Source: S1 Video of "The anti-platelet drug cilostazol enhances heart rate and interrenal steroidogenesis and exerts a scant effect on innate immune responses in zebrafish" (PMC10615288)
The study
The authors keep zebrafish embryos in water containing cilostazol, an anti-platelet drug that inhibits phosphodiesterase-3, and test what it does to the heart rate, to the steroid-producing interrenal tissue, and to neutrophils and macrophages after the tail fin is cut.

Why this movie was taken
It is the representative blank-control recording for the heart rate measurements: one live wild-type embryo at 3 days post fertilization, with neither cilostazol nor the DMSO vehicle. Companion movies show a vehicle control and a 100 µM cilostazol embryo. It is a single panel, side view, in transmitted light with contrast-enhancing oblique illumination on a stereomicroscope; there is no fluorescent marker, and colours are those of the tissue and its pigment. The methods give recording at 25 frames per second; 399 frames would be about 16 s if none were dropped or added. No clock or scale bar is visible. The authors measured heartbeats from pixel changes over time in a region chosen within the heart; that region is not marked here. Whether this embryo was anaesthetised is not stated.

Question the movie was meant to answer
How does the heart beat in an untreated embryo at this age, and at what rate and regularity?

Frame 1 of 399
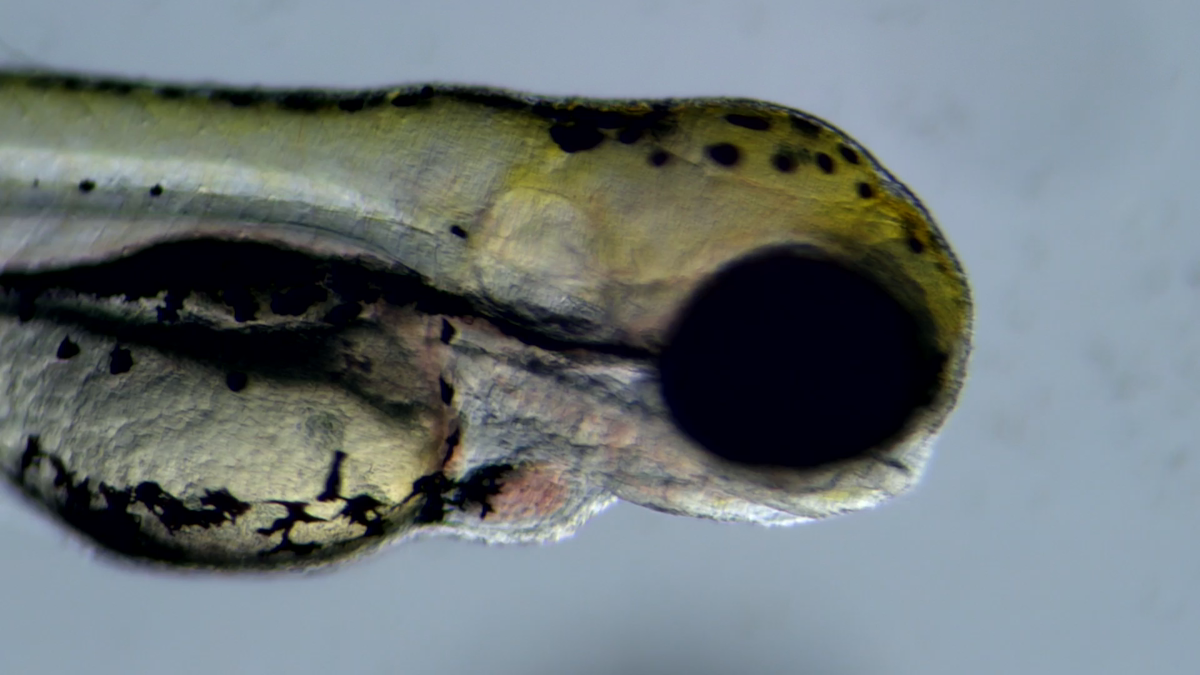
The heart of this 3-day embryo sits beneath the throat, between the yolk and the jaw, and at this age it is a looped two-chambered pump. In zebrafish generally, venous blood returns across the yolk into the atrium, passes to the ventricle, and leaves through the outflow tract to the gill arches and body. Pacemaker cells at the venous inlet start each beat, and cyclic AMP tunes their pace. PDE3 breaks cyclic AMP down, so an inhibitor such as cilostazol could raise the rate; this untreated embryo supplies the baseline. Rates of roughly 2–3 beats per second are typical, so 25 frames per second should give about 8–12 frames per beat.

Here haemoglobin-tinted blood fills a chamber close to the ventral body wall, just ahead of the yolk's branched melanophores. It is probably the ventricle, though the chambers overlap in side view and one still cannot fix the phase of the beat. A similar tint at the front of the yolk suggests returning venous blood. The pericardium fits closely, with no obvious oedema, and the pigmented eye, clear ear vesicle and remaining yolk suit a healthy embryo of this age. Rate and regularity need the coming frames.

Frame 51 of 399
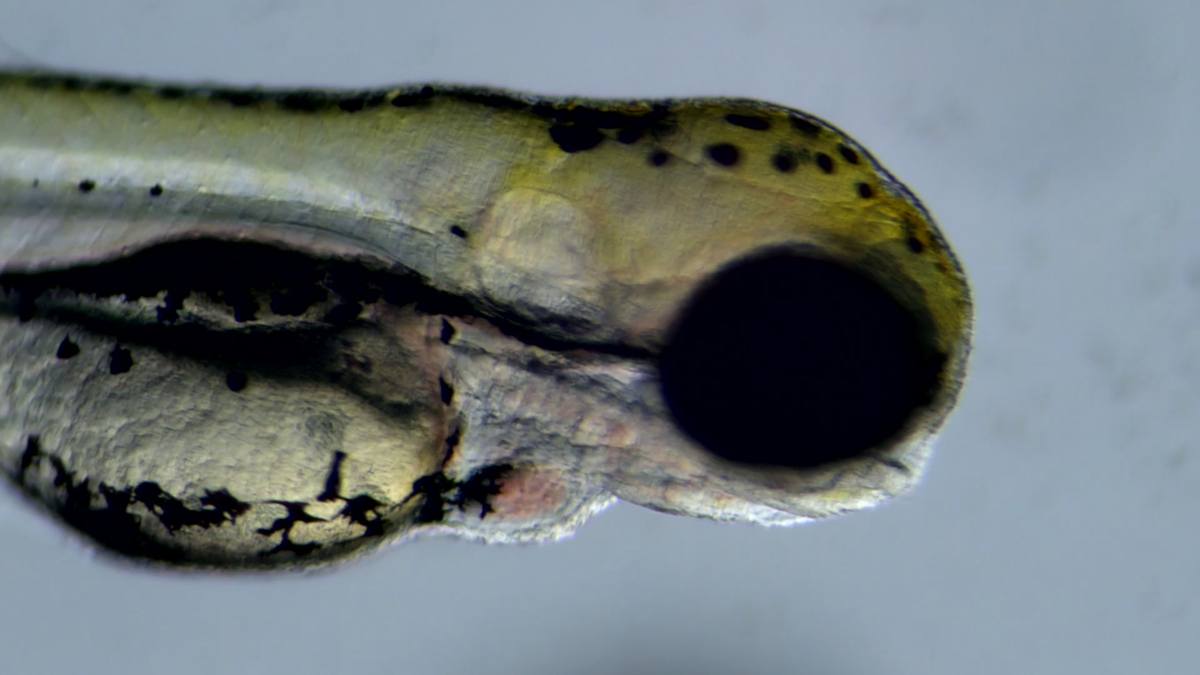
The heart completes seven beats here, its two chambers passing blood back and forth. In the first, the ventral chamber is full at frame 1 and pales by 3 while fresh blood enters a patch just behind and above it, against the front of the yolk. By 5 the ventral chamber is small and pale. At 7 the patch is shrinking while dense blood gathers at the rear of the ventral chamber, and by 8 the patch is pale and the ventral chamber full again. That order supports the earlier ventricle identification and makes the patch the atrium, so the tint there is at least partly atrial blood rather than only venous return. The atrium fills while the ventricle ejects, then contracts to load it, with the atrioventricular valve presumably limiting backflow.

The ventricle refills about every 7.2 frames, or roughly 207 beats per minute (about 3.5 per second) if frames are evenly timed at 25 per second. Frame 51 catches the next filling almost complete. No beat is missing. Head and trunk stay still, so the changes come from the heart, not from swimming.

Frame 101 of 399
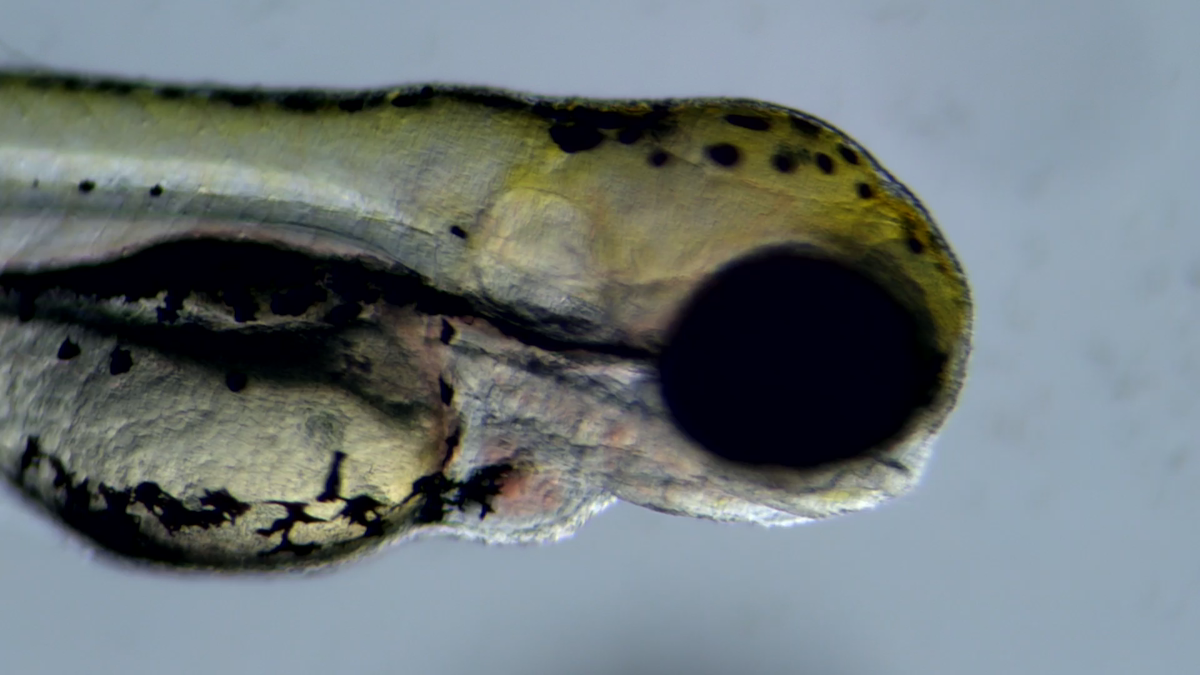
The heart completes seven more beats at the same pace, and the last frames catch a transfer in progress. At frame 100 the atrium is loaded beside a small, pale ventricle. At 101 the atrial patch has shrunk and dense blood lies at the back of the ventricle, next to the atrium, while its front stays pale. Atrial contraction is therefore pushing blood through the atrioventricular opening and filling the ventricle from behind; a late-contracting ventricle squeezing out its last blood would not gain tint from one step to the next, as this one does.

Successive fillings again come about 7.2 frames apart, close to 208 beats per minute if frames are evenly timed, and each is followed by paling of the ventricle and refilling of the atrium. The chambers therefore beat one for one, without a missed beat. The body shows no twitch and the pericardium does not swell.

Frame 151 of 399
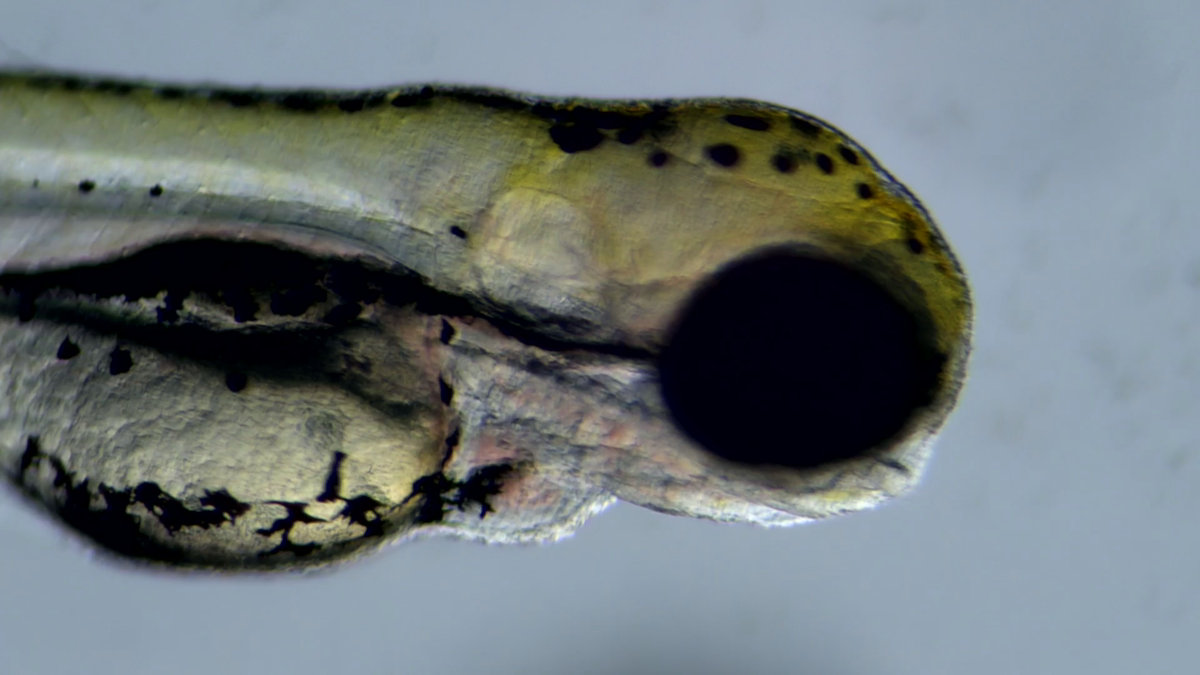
The heart keeps exchanging blood between its chambers without a pause, completing almost seven more cycles. In each, blood enters the ventricle from its rear and spreads across the lumen within one or two frames. The ventricle then pales and narrows over about three frames, its wall standing out around the remaining blood, while the atrium darkens against the yolk. By frame 151 the atrium is still loaded and a small pool lies at the back of the ventricle, as the next atrial contraction begins.

Rear loading followed by a full ventricle marks filling through the atrioventricular opening. The contrast between quick loading and slower emptying suggests that the atrium gives up its blood in a brief squeeze, whereas the ventricle ejects over a longer contraction against arterial load.

Fillings stay about 7.2 frames apart, near 207 beats per minute if frames are evenly timed, so neither the pacemaker nor conduction between the chambers falters. The trunk and head show no twitch.

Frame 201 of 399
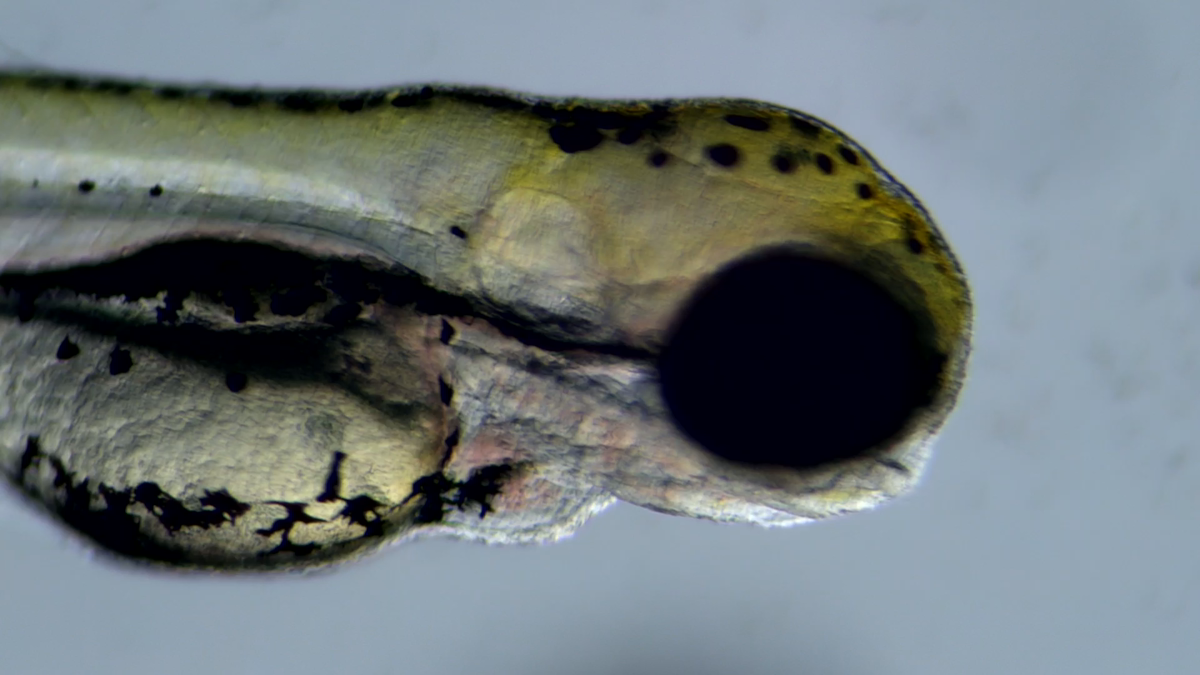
The heart repeats the exchange of blood seven times at a steady pace. Near the end, the atrium is loaded at frame 194, has lost most of its blood by 195 and is pale by 196, when the ventricle is densely filled. The ventricle is still full at 197, then pales and narrows through 199 as fresh blood enters the atrium from the yolk side. By 201 the atrium is loaded again beside a pale ventricle, so the heart is about to begin another transfer.

This is brisk atrial contraction loading the ventricle, then ventricular ejection as the relaxing atrium refills, probably from the veins. The ventricle stays full for a frame or so between loading and ejection, which fits a conduction delay between the chambers.

Fillings remain about 7.2 frames apart, close to 208 beats per minute if frames are evenly timed. Each atrial transfer is followed by ejection, so no beat is dropped, and the pericardium stays close-fitting.

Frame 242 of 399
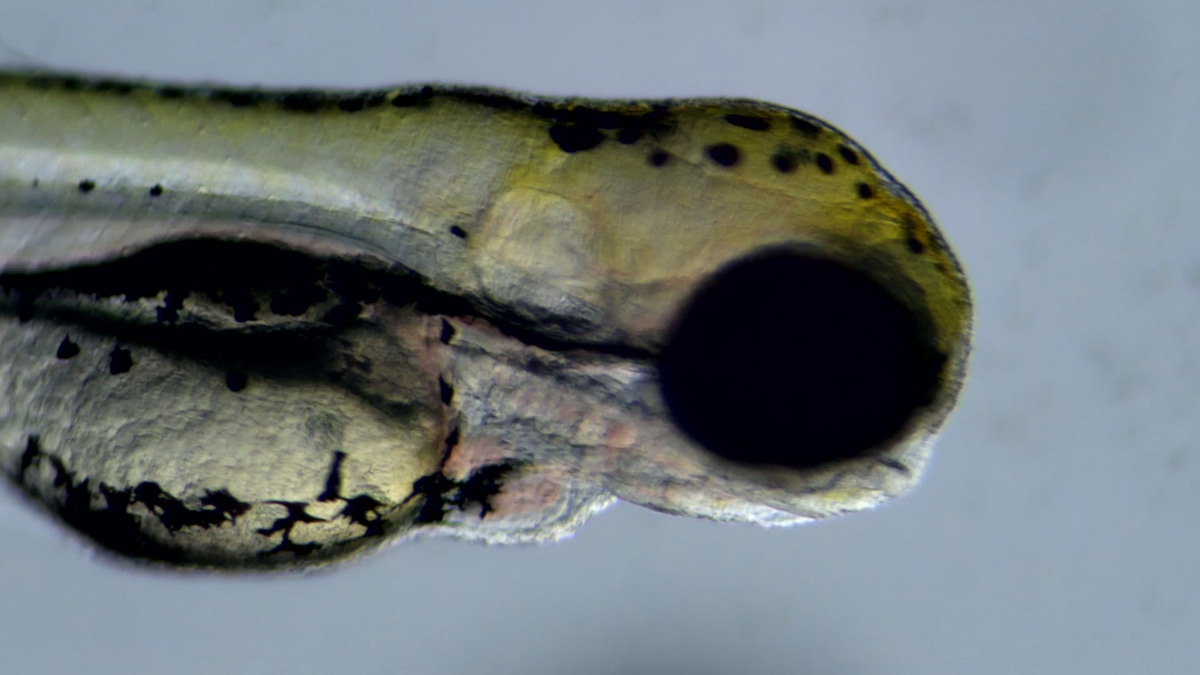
The heart beats on through about five and a half more cycles. At frame 201 the atrium is loaded beside a pale ventricle with a small rear pool, and its contraction fills the ventricle by 203. The ventricle is densely filled again near 210, 218, 225, 232 and 239. After the last of these it stays full through 240, then pales within a clear wall by 242 while the atrium takes in new blood from the front of the yolk.

Fillings are about 7.2 frames apart, or roughly 208 beats per minute, if frames are evenly timed at 25 per second. One group measured 171 ± 6 beats per minute at 72 hours at about 27 °C (PMC13262856), so this heart is brisk. The same group found that temperature changes of up to one degree altered rate by about a fifth, so warmth could contribute, as could lack of anaesthetic; neither is reported here. The evenness of the intervals suggests a steady pacemaker.

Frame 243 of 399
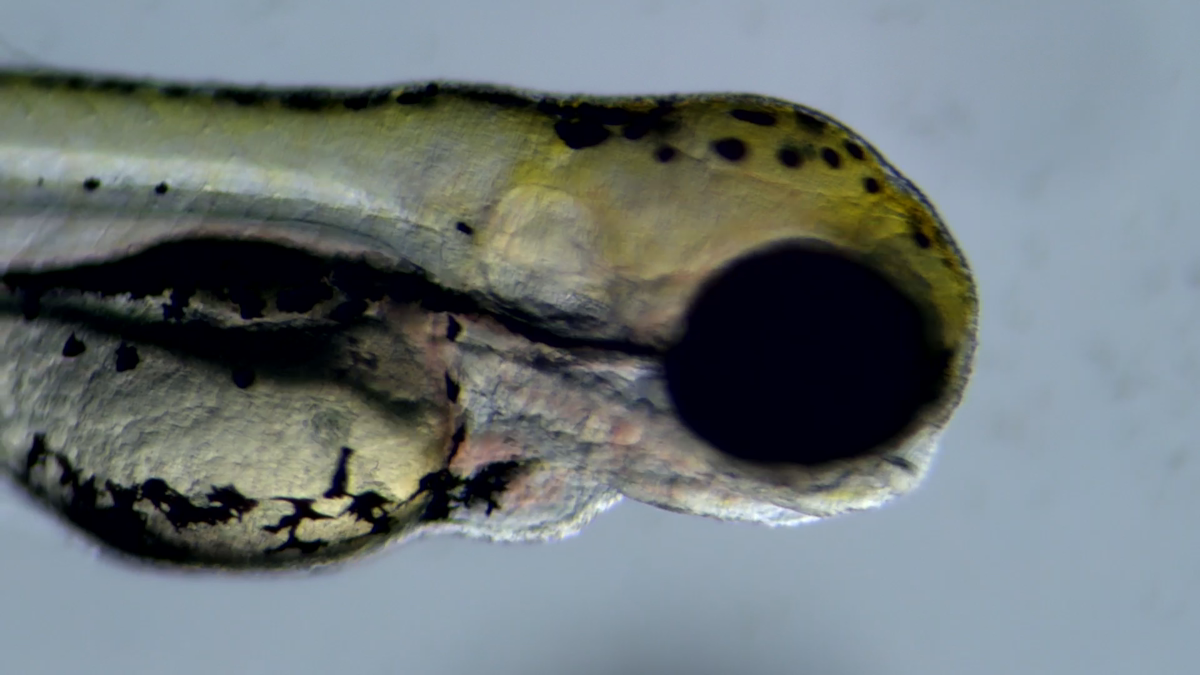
The embryo's body shifts abruptly for the first time, while the heart goes on through its cycle. Within one nominal 40 ms step, the head, trunk and yolk all move headward by about 2% of the eye's width, and the head lifts a little more than the trunk. The pigment cells, eye and ear vesicle travel together, so this is a nearly rigid push with slight tilting, too widespread to come from the beating heart.

Specks in the background around the embryo keep their places, so it has moved relative to them rather than being carried with the dish. A brief contraction of trunk muscle, pushing from the tail out of view, is a plausible cause, since fast muscle at this age can act within tens of milliseconds. No bend is visible, so a water current would also fit. Missing frames would not, because the heart advances by only one ordinary step: the ventricle is nearly empty and lightly tinted, and the atrial patch gains blood. A twitch would suggest the embryo is not fully immobilised.

Such a jerk could add a false peak to a pixel-based heartbeat trace.

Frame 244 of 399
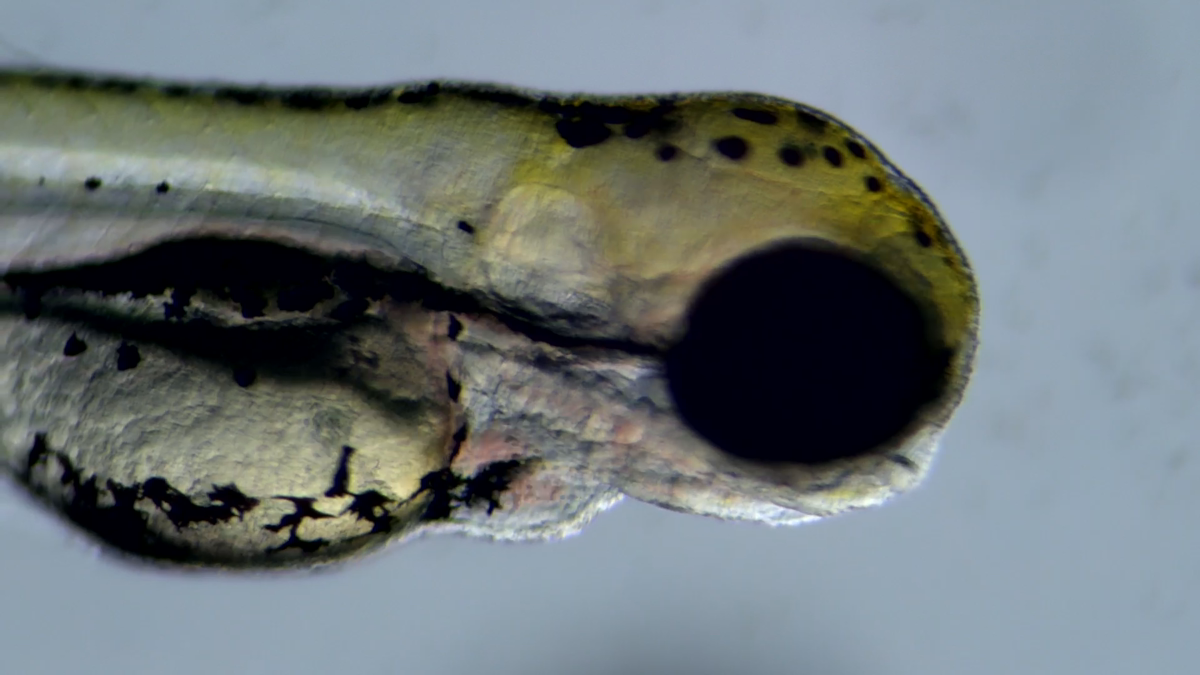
The embryo keeps sliding headward, but only by a small fraction of a melanophore's width. Trunk and head pigment cells and the eye shift together without visible bending, so the whole body is again carried nearly rigidly. A weak push from tail muscle out of view, or a current, still fits. Water drag normally stops so small an animal almost at once, so some force may still be acting.

The heart changes little, as expected near the end of atrial filling: the atrium is almost at its fullest, and the ventricle behind its clear wall stays lightly tinted, perhaps a trace redder. A little blood may already be seeping into the relaxing ventricle, although the swelling atrium could overlap it in side view. There is no sign that the movement interrupts the beat.

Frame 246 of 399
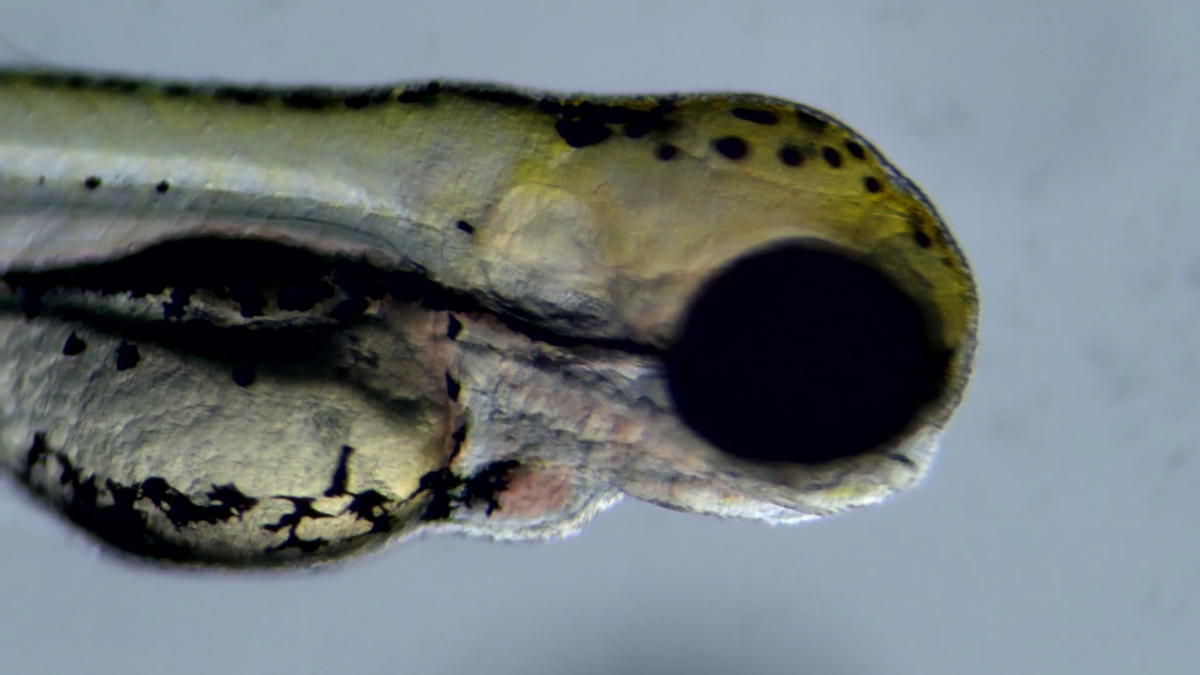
The atrium contracts and loads the ventricle. It starts full against the front of the yolk, beside a lightly tinted ventricle. One step later its blood patch has shrunk while dense blood appears at the rear of the ventricle. By the next step the atrium is pale and blood fills the ventricle evenly. The atrium has squeezed its blood through the atrioventricular opening within about 80 ms.

This is the same loading from behind seen in earlier beats, and it comes about seven frames after the last one, so the jerk of the body has not delayed the pacemaker. The previous frame was the pause just before atrial contraction.

The body has stopped sliding headward, and the transfer proceeds without visible disruption.

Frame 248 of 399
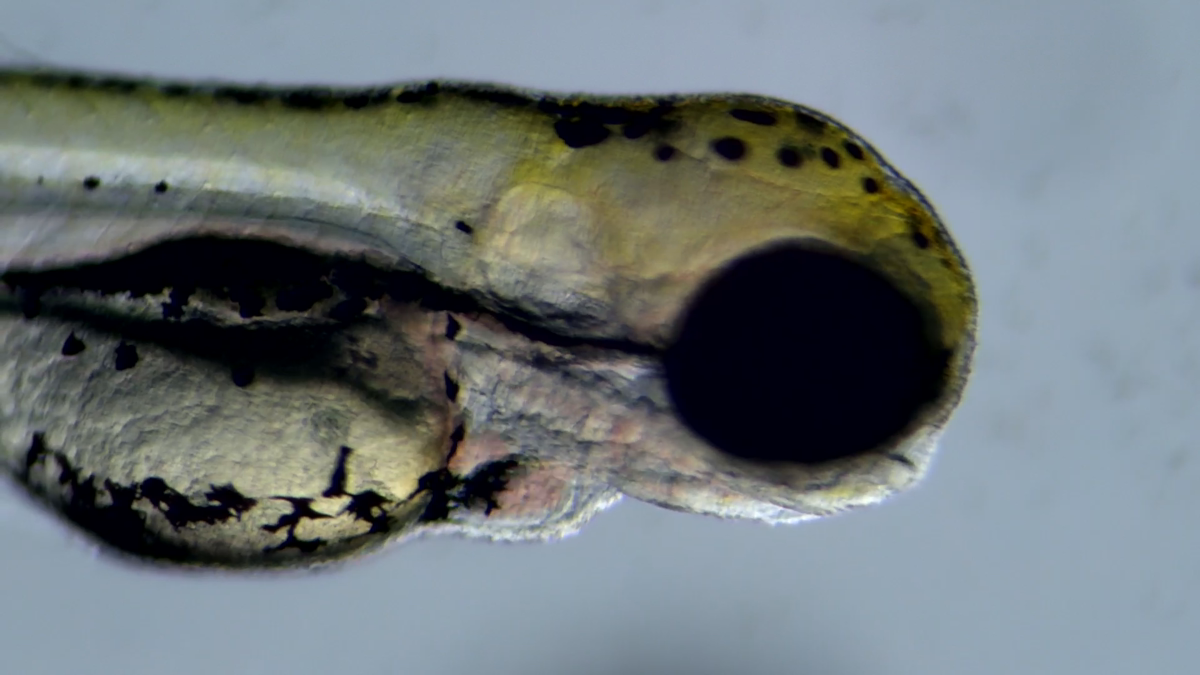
The ventricle reaches its fullest and begins to eject while the atrium relaxes and refills. Blood still fills the ventricle deeply one step after loading, with the atrium pale. In the next step the ventricle becomes slightly paler and smaller, its front wall stands out, and a fresh blood patch appears in the atrium against the yolk. A stronger tint along the front of the yolk comes just before that patch, suggesting venous inflow; slight backflow from the ventricle cannot be excluded.

Ejection therefore starts roughly 80–120 ms after atrial contraction began. In zebrafish generally, slow-conducting muscle of the atrioventricular canal delays the ventricle from about 48 hours of age, giving it time to fill (PMC8371477), and a similar delay probably acts here.

The body slips back slightly, perhaps recoiling from the earlier push, without visibly interrupting the beat.

